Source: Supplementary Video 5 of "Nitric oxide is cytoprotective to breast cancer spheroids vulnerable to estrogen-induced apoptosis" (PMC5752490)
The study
The authors grow spheroids from human MCF7 breast cancer cells, a line vulnerable to estrogen-induced apoptosis, with or without prior estradiol (E2) treatment, and test how they respond to the nitric oxide donor DETA/NO.

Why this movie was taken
It belongs to a set of four invasion-assay movies (untreated or E2-treated cells, each without or with 1 µM donor). This one should be E2-treated spheroids without donor. Two-day spheroids, formed one per microchamber in a hydrogel array, were embedded in type I collagen and filmed. Bright field, greyscale, no fluorescent marker; single panel. The file has 5 frames; the paper gives an 18 h period for these movies, but no clock is printed and the frame interval is not stated. Scale bar 0.2 mm.

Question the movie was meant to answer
Do the spheroids' shape and position in the collagen change over time, and if so how?

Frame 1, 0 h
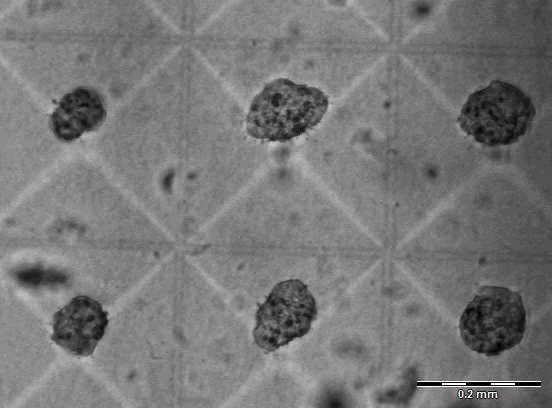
Each spheroid is a small tumour-like cluster of MCF7 cells, probably a hundred to a few hundred, held together as a cohesive epithelial mass. In other work, MCF7 cells adhere robustly to each other through E-cadherin yet migrate well, and their spheroids can spread on collagen I as a coherent mass (PMC11696905); integrins such as α2β1 probably provide the grip. They also carry estrogen receptor alpha, so the presumed estradiol pretreatment would have switched on growth and survival genes and may have altered adhesion and motility. Collagen now gives the outer cells fibres to pull on. The film tests whether cell-cell cohesion holds or the rim cells advance, as a group or singly, reshaping or moving the spheroid. It serves as the donor-free baseline only if the label is right; the donor-treated version of the same experiment is not excluded.

At the start the six spheroids are compact and separate, about 80 to 110 µm in mean diameter, one per microchamber. Their sharp borders and lack of surrounding dispersed cells indicate that cohesion dominates. The shapes already differ, from nearly round to oval or lobed, so tension and packing are probably uneven. Fine short spikes project from several rims, notably the upper middle spheroid; they may be protrusions probing the collagen, though bright field cannot separate these from blebs or attached debris. Viability cannot be judged from the dark mottling, which probably reflects light scattering by packed cells.

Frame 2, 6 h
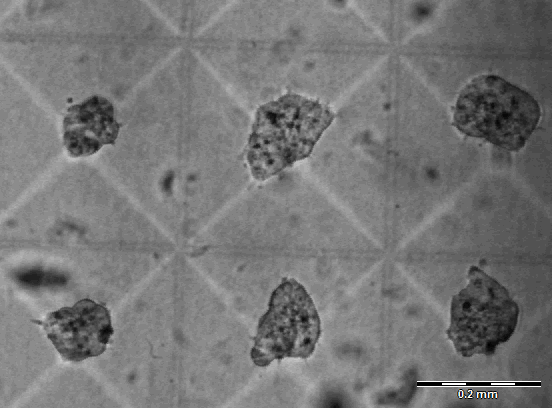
All six spheroids have begun to spread and remodel as cohesive groups. Each covers about 20–35% more area and looks paler, so the masses are probably flattening as well as changing shape. Division alone is unlikely to explain this within hours, since MCF7 cells usually take a day or more to double; in other work MCF7 spheroids laid on collagen I enlarge their area three- to four-fold in 24 h by collective spreading (PMC11696905). Each spheroid keeps a continuous border and no cell clearly leaves, so cell-cell adhesion still holds while rim cells probably pull on collagen through integrins and actomyosin.

The upper middle spheroid becomes angular and its bulk shifts about 35 µm toward the lower row, its far rim retreating as its near rim advances. The upper left one moves roughly 25 µm and becomes more lobed, with pale gaps between cell groups. The lower right one extends a blunt tip by about 35 µm, and the lower middle one bulges a rounded lobe at its base. These differing directions against a fixed microchamber grid rule out stage drift as the main cause. Collagen deformation could still contribute: a small particle beside the upper left spheroid shifts about 24 µm sideways in the same direction as the spheroid, while other specks stay fixed to the grid. Rim spikes persist, and the lower left spheroid now has a longer one, which is consistent with protrusions.

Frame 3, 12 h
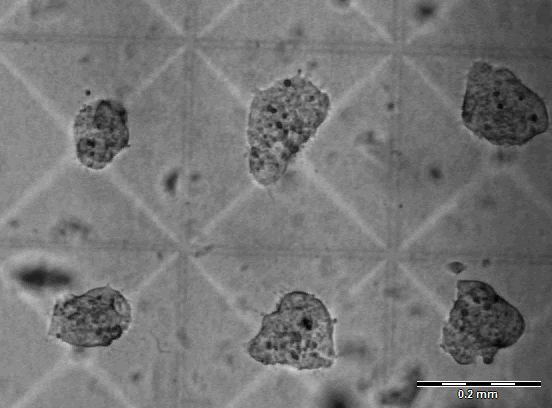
The spheroids keep spreading and remodelling as cohesive groups, adding roughly 10–25% in area, but their extensions are partly reversible. The lower middle spheroid pulls in its upper end by roughly 20 µm while its base broadens, and the lower right one loses its blunt tip. Meanwhile the upper middle spheroid lengthens as its upper rim advances about 30 µm, and the upper right one pushes out a corner by about 20 µm. The rim cells are probably making and releasing integrin grips on collagen while actomyosin tension and cell rearrangement reshape the mass, with no sustained invading strand yet.

The upper left spheroid travels a further 17 µm or so against the grid and takes a smoother oval outline, although dark cell groups inside it are still set apart by paler regions. The small particle beside it is again displaced sideways by a similar distance, so matrix or fluid movement may accompany this shift. The lower left spheroid mostly elongates: its rim nearest the lower middle spheroid advances about 25 µm while the opposite side, which bore the long spike, stays nearly in place. That spike is gone, so it was transient and did not lead the advance.

A small dark body now lies just beyond the lower right spheroid's retracted end. It could be a shed cell, a fragment pinched from the lost tip, or drifting debris; its release was not captured.

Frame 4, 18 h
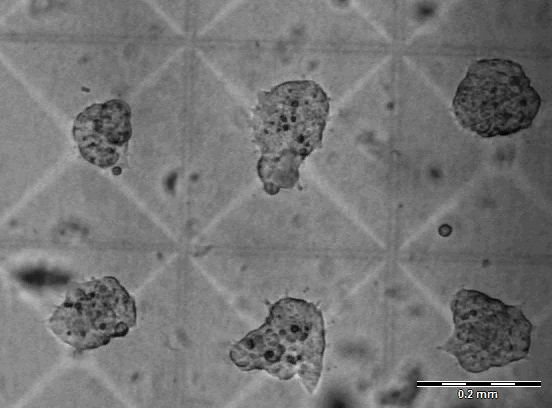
The spheroids keep reshaping as cohesive groups, but now in opposite ways, so forces at each rim are probably balanced locally. The lower middle spheroid pushes out a blunt lobe by about 30 µm and, at its base, a tapered tip by about 40 µm. These are its strongest extensions so far, probably rim cells pulling on collagen while still attached to their neighbours. Round, sharply bordered structures, some with dark centres, stand out inside it. The lower left spheroid adds another 15–20% in area, and the lower right one absorbs its basal prongs but draws out a new pointed protrusion, about 25 µm long, on the side facing the lower middle spheroid, while covering about 10% more area. The upper right spheroid instead loses its corner, rounds up and shifts about 15 µm without changing its area, so tension has redistributed its outline rather than compacted it. The upper left one almost stops moving and spreading.

The upper middle spheroid narrows at a waist above a smoother-textured lower lobe, which bears a rounded, cell-sized bulge. Round bodies about 15–20 µm across now lie beside the upper left spheroid and between the two right-hand ones. They may be shed or dying cells; they show no invasive elongation, and their origin was not captured. The earlier dark body has gone from its place, so it was not fixed in the collagen or left focus; the round body between the right-hand spheroids could be the same object.

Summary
MCF7 spheroids behave as cohesive epithelial tissues. Cell-cell junctions, probably E-cadherin-based, hold each mass together while rim cells likely grip collagen through integrins and pull with actomyosin. At 0 h the six spheroids are compact, with some short rim spikes. By 6 h all six cover 20–35% more area and look paler, several are angular or lobed, and the upper ones in the left and middle columns have shifted by about 25–35 µm. By 12 h some extensions have been withdrawn while other rims advance, the upper left spheroid has travelled further and the lower left one has elongated. By 18 h the lower middle spheroid has pushed out a lobe and a tapered tip, the lower right one a pointed protrusion, the upper right one has rounded up, the upper middle one has a waist, and the upper left one has almost stopped moving. Round bodies lie outside two spheroids, but no single-cell invasion or lasting multicellular strand appears. Adhesion and tension probably compete locally, giving each spheroid its own course. Times are nominal: only four distinct time points are shown, against five in each companion invasion movie.

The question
Yes, shape and position both change. All six spheroids spread, reaching about 1.45 to 1.85 times their starting area by 18 h, and remodel their outlines by pushing out and pulling back lobes, corners and tips. Their centres end roughly 20–45 µm from their starting places, in different directions and beyond the few micrometres of grid drift, most clearly in the upper left spheroid from 0 to 12 h. All remain single cohesive masses. The movie answers clearly that they change, but only partly how: sparse frames hide the intermediate steps, and without z-data, active migration cannot be separated from spreading or collagen deformation. A particle beside the upper left spheroid was displaced sideways with it, so moving matrix or fluid is a real possibility there. The movie cannot show effects of estradiol or donor alone. Spheroids also enlarge and shift in the three companion invasion movies, and file order leaves open that this is the donor-treated set.

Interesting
1. Round, sharply bordered structures, some with dark centres, become prominent inside the lower middle spheroid at 18 h. They could be vacuoles, dying cells or cell-in-cell structures; MCF7 cells undergo entosis, at about 1.5–2% in monolayers (PMC5624876). Low confidence, since thinning alone may reveal them and similar structures appear in the companion movies. Test with membrane dyes, LAMP1, cleaved PARP (MCF7 lacks caspase-3, PMC2376174) and ROCK inhibition.

2. All six spheroids, especially both middle ones and the lower left, cover more area by 18 h and look paler. They may flatten where adhesion beats cohesion, like a drop wetting a surface, as MCF7 spheroids do on collagen I (PMC11696905). High confidence in the area increase, moderate in thinning, low in cause. Test with confocal z-stacks, integrin β1 or E-cadherin blocking and proliferation labelling.

3. Neighbours diverge: at 18 h the upper right spheroid is round and nearly spike-free, while the lower middle one is extended. Local collagen or differing cell states could explain this. High confidence in the difference, low in cause. Test with collagen reflection imaging, traction mapping and many more spheroids.

